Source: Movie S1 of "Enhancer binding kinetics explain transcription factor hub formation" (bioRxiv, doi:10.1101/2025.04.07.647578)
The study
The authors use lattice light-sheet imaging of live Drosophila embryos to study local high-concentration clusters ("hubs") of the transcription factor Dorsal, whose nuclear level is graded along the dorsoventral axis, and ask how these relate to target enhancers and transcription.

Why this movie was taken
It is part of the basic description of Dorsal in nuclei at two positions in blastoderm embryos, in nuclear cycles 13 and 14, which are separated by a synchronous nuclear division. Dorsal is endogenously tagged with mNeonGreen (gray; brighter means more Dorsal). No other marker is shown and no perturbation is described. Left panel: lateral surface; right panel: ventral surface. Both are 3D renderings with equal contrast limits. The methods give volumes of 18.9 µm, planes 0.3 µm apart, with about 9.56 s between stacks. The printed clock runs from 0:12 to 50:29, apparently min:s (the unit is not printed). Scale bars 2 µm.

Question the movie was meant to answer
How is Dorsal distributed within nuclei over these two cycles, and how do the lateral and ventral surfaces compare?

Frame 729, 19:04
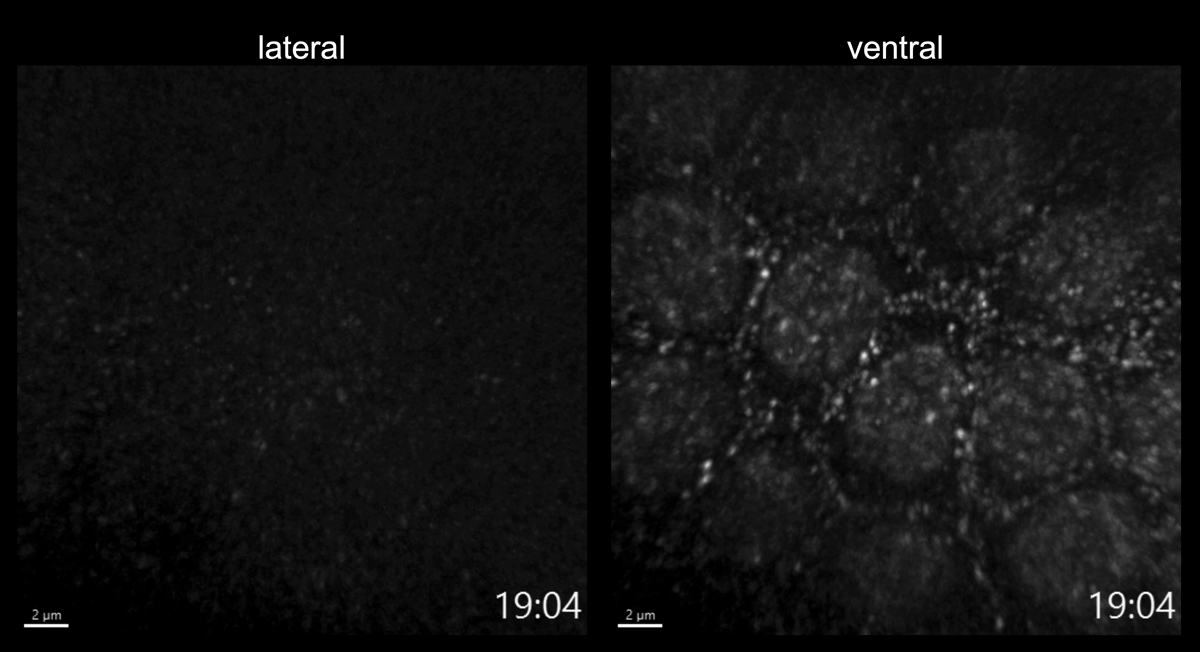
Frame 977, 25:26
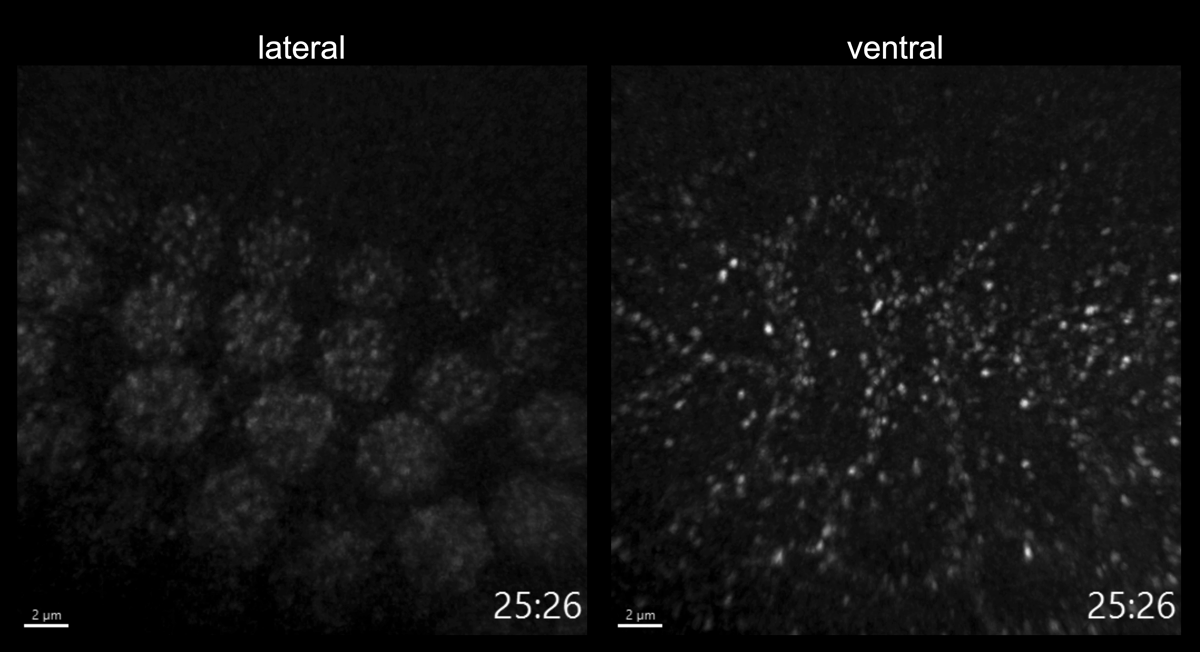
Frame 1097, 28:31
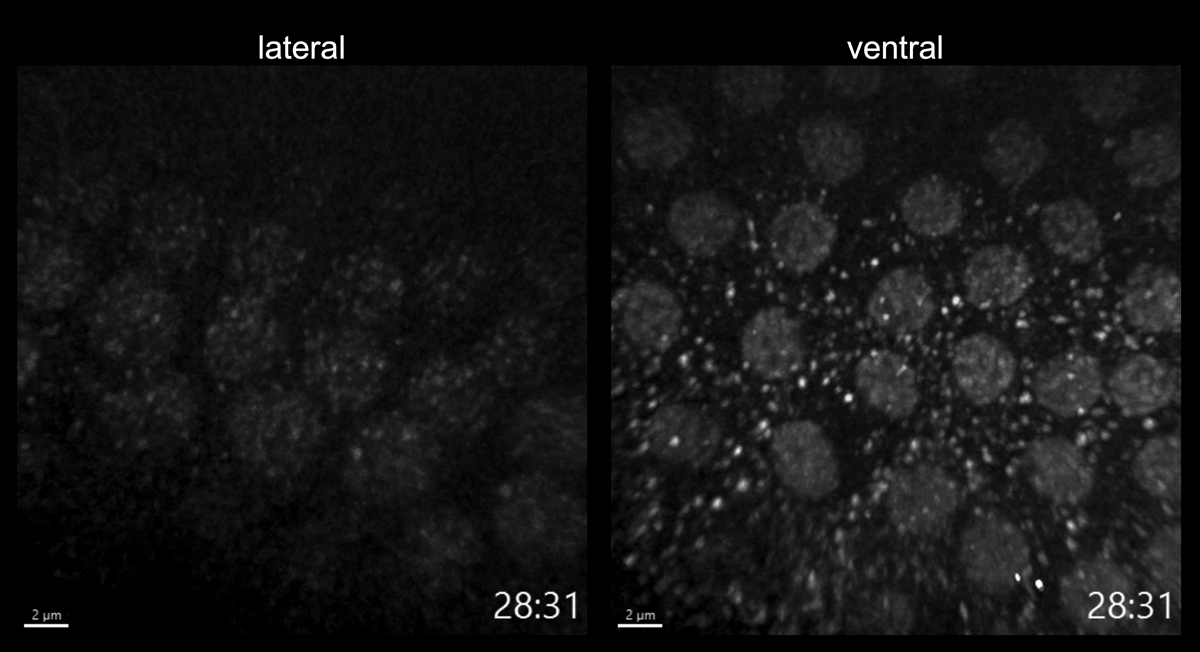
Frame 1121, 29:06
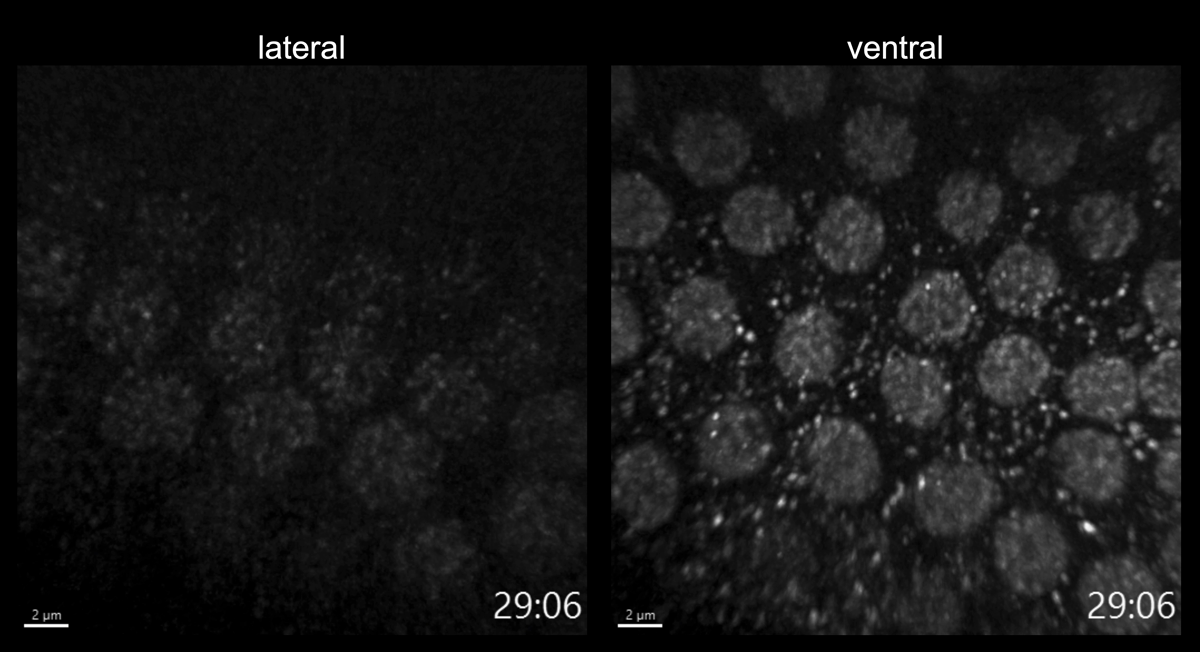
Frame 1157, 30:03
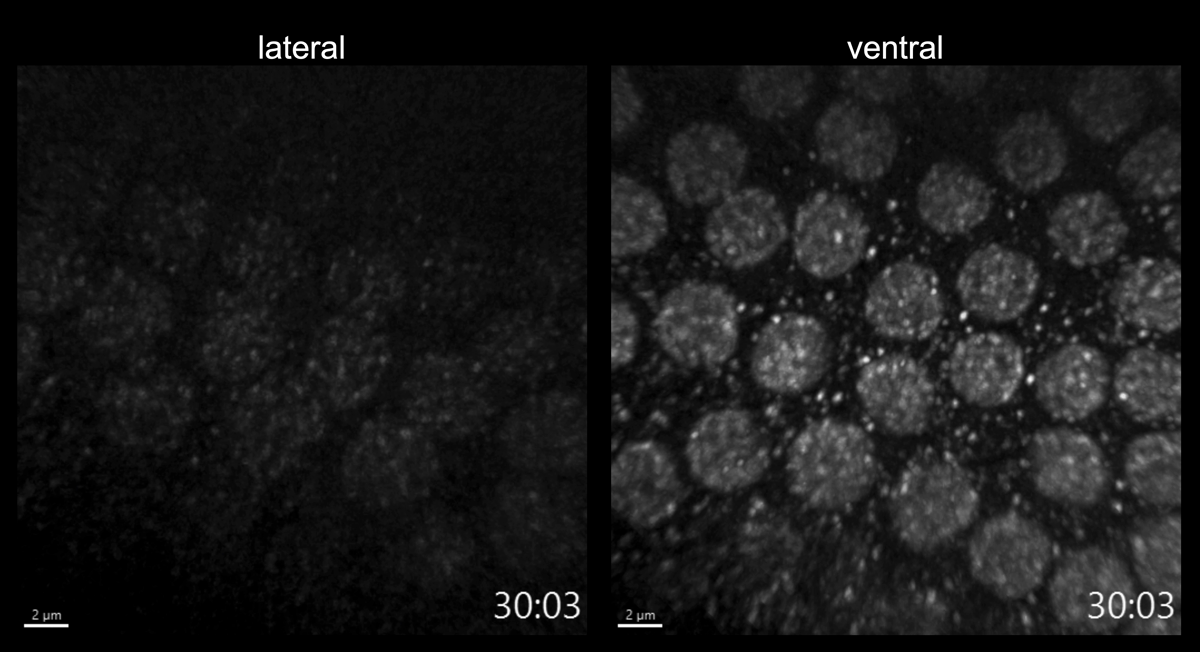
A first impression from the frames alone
Dorsal puncta form a mesh around nuclei, keep it after nuclei empty, then scatter as new nuclei form. Seen: bright Dorsal-mNeonGreen puncta line up around ventral nuclei from about 15:59, clearly by 19:04. They keep this polygonal mesh after nuclear Dorsal is lost (21:46 to 26:01), then scatter by 27:33. Known: syncytial furrows deepen into mitosis and regress as it ends. Inference: the puncta are attached to or trapped beside furrows or recycling endosomes, so part of the Dorsal pool follows the cortical membrane cycle rather than the nuclear envelope. The background describes only nuclear Dorsal, so this cytoplasmic organisation is unexplained.

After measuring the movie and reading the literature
Dorsal spots outline ventral furrow-like borders during mitosis
In one division of one fly embryo's belly side, spots of Dorsal outside the nuclei gathered into thin chains between neighbouring nuclei, kept that pattern for several minutes after the nuclei lost their Dorsal, and then scattered as new nuclei formed; two flank recordings showed no such pattern.

What is untested comes first. There is no membrane, endosome or Toll marker, no untagged embryo and no second ventral mitosis, so the mesh is one division in one embryo and its cause is inferred.

The ventral cytoplasm holds many bright Dorsal-mNeonGreen puncta. Late in cycle 13 they gather between nuclei and form thin chains around nuclear territories. The chains remain when nuclei lose Dorsal and disappear as daughter nuclei form.

The best whole-field test fixed nuclear centres just before Dorsal loss and compared puncta in borders with puncta in former nuclear cores. In three consecutive windows, frames 825 to 937, borders hold 1.28-1.30 times the signal, matched by only 4-6 of 128 shifted controls. Before frame 773 and after 941 the test is not significant. A density map stays correlated with the early mesh until about 24-25 min. The network is visible to 26:01, but that last part is by eye, as the field drifts and stretches.

Whether these are true lines is less secure. Four hand-placed edges have contrast of 1.5-1.7 in frames 857-897, three at or above the random 95th percentile, and widths of 0.6-1.05 um. Of 18 automatically placed edges only 7 beat controls in that window and few or none in others; one later window is positive without a visible mesh. Anisotropy and empty-space measures gave no support.

The puncta are strongly ventral here: 56-67 strong spots in a central window against 1-2 laterally. Neither of two lateral mitoses shows a mesh. This argues against a general autofluorescent organelle, without excluding it.

The timing and shape fit the furrow cycle, in which membranes reach 6-9 um at metaphase and regress from anaphase. I put furrow association at 0.65, and passive exclusion by nuclei and spindles at 0.25. Toll signalling sites are plausible because Dorsal binds Tube and Pelle, but this is untested. Clathrin and dynamin leave metaphase furrows, which speaks against active clathrin endocytosis there, and nothing supports recycling endosomes in particular.

The paper's text passages do not mention it. Fig. 1C and Fig. S1C show extranuclear ventral puncta without comment, plots are nuclear and interphase-only, and Fig. 2 masks the cytoplasm. The nearest opened paper, PMC4359736, describes the furrows but no Dorsal puncta in the passages read; several older papers could not be opened. Ventral embryos with a membrane marker, with and without Toll activity, would decide it.

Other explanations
(1) Passive exclusion: puncta are squeezed into gaps by large nuclei, then kept out of the spindle territory. The border/core excess in a check is equally expected here. Against: the clearest chains are narrower than the gap and have dark cytoplasm on both sides, but only a minority of automatic edges (7/18) pass as lines. About 0.25.
(2) Autofluorescent or general organelles at furrows. Against: 2 of 2 lateral recordings lack bright puncta and mesh. Not excluded: different embryos, depth, no untagged control. About 0.1.
(3) Tag-dependent aggregates or degradation bodies of Dorsal. Fits ventral bias, untested; can coexist with furrow position. About 0.15.
(4) Projection, deconvolution or display artefact. Against: recurs in independent stacks; puncta in single slices (Fig. 1C). Under 0.05.

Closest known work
Nearest opened: PMC4359736 (passages): furrows surround nuclei, 6-9 um in metaphase, regress from anaphase; clathrin and dynamin leave metaphase furrows; cites Mavrakis 2009 on spread of the Dorsal gradient when actin is disrupted. Same membrane cycle; no Dorsal puncta in passages read. Left as new: Dorsal-mNeonGreen puncta arranged in a ventral mesh through nuclear emptying.
PMC3781037 (passages): Dorsal binds Tube and Pelle in a Toll complex, though the complex is not strictly required; cites Towb 1998 on Tube and Pelle at the embryo surface. No mitotic mesh.
PMC11993255 (passages): live Dorsal, no cytoplasmic puncta in passages read.
PMC11330768 (keyword check): only references matched, including Toll at the syncytial plasma membrane.
PMC12026892, PMC13651869 (passages): versions of the source, not described.
Not opened, leads only: Towb 1998, DeLotto 2007, Mavrakis 2009, Lund/DeLotto 2010 (recalled).

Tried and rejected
Against or null: local anisotropy; empty space; fixed-centre border/core test outside 773-937, including 601-745 where chains are seen by eye; automatic edges, convincing in one window only and positive in 1037-1065 where no mesh is seen; fixed edges after 989. Fixed geometry cannot follow drift, stretching or nuclei at different depths, so late nulls do not show absence, but they do not support persistence either. Scattering at 27:33 coincides with fast drift, though single frames also lack the mesh. Puncta were not tracked, so whether the same puncta persist is unknown.

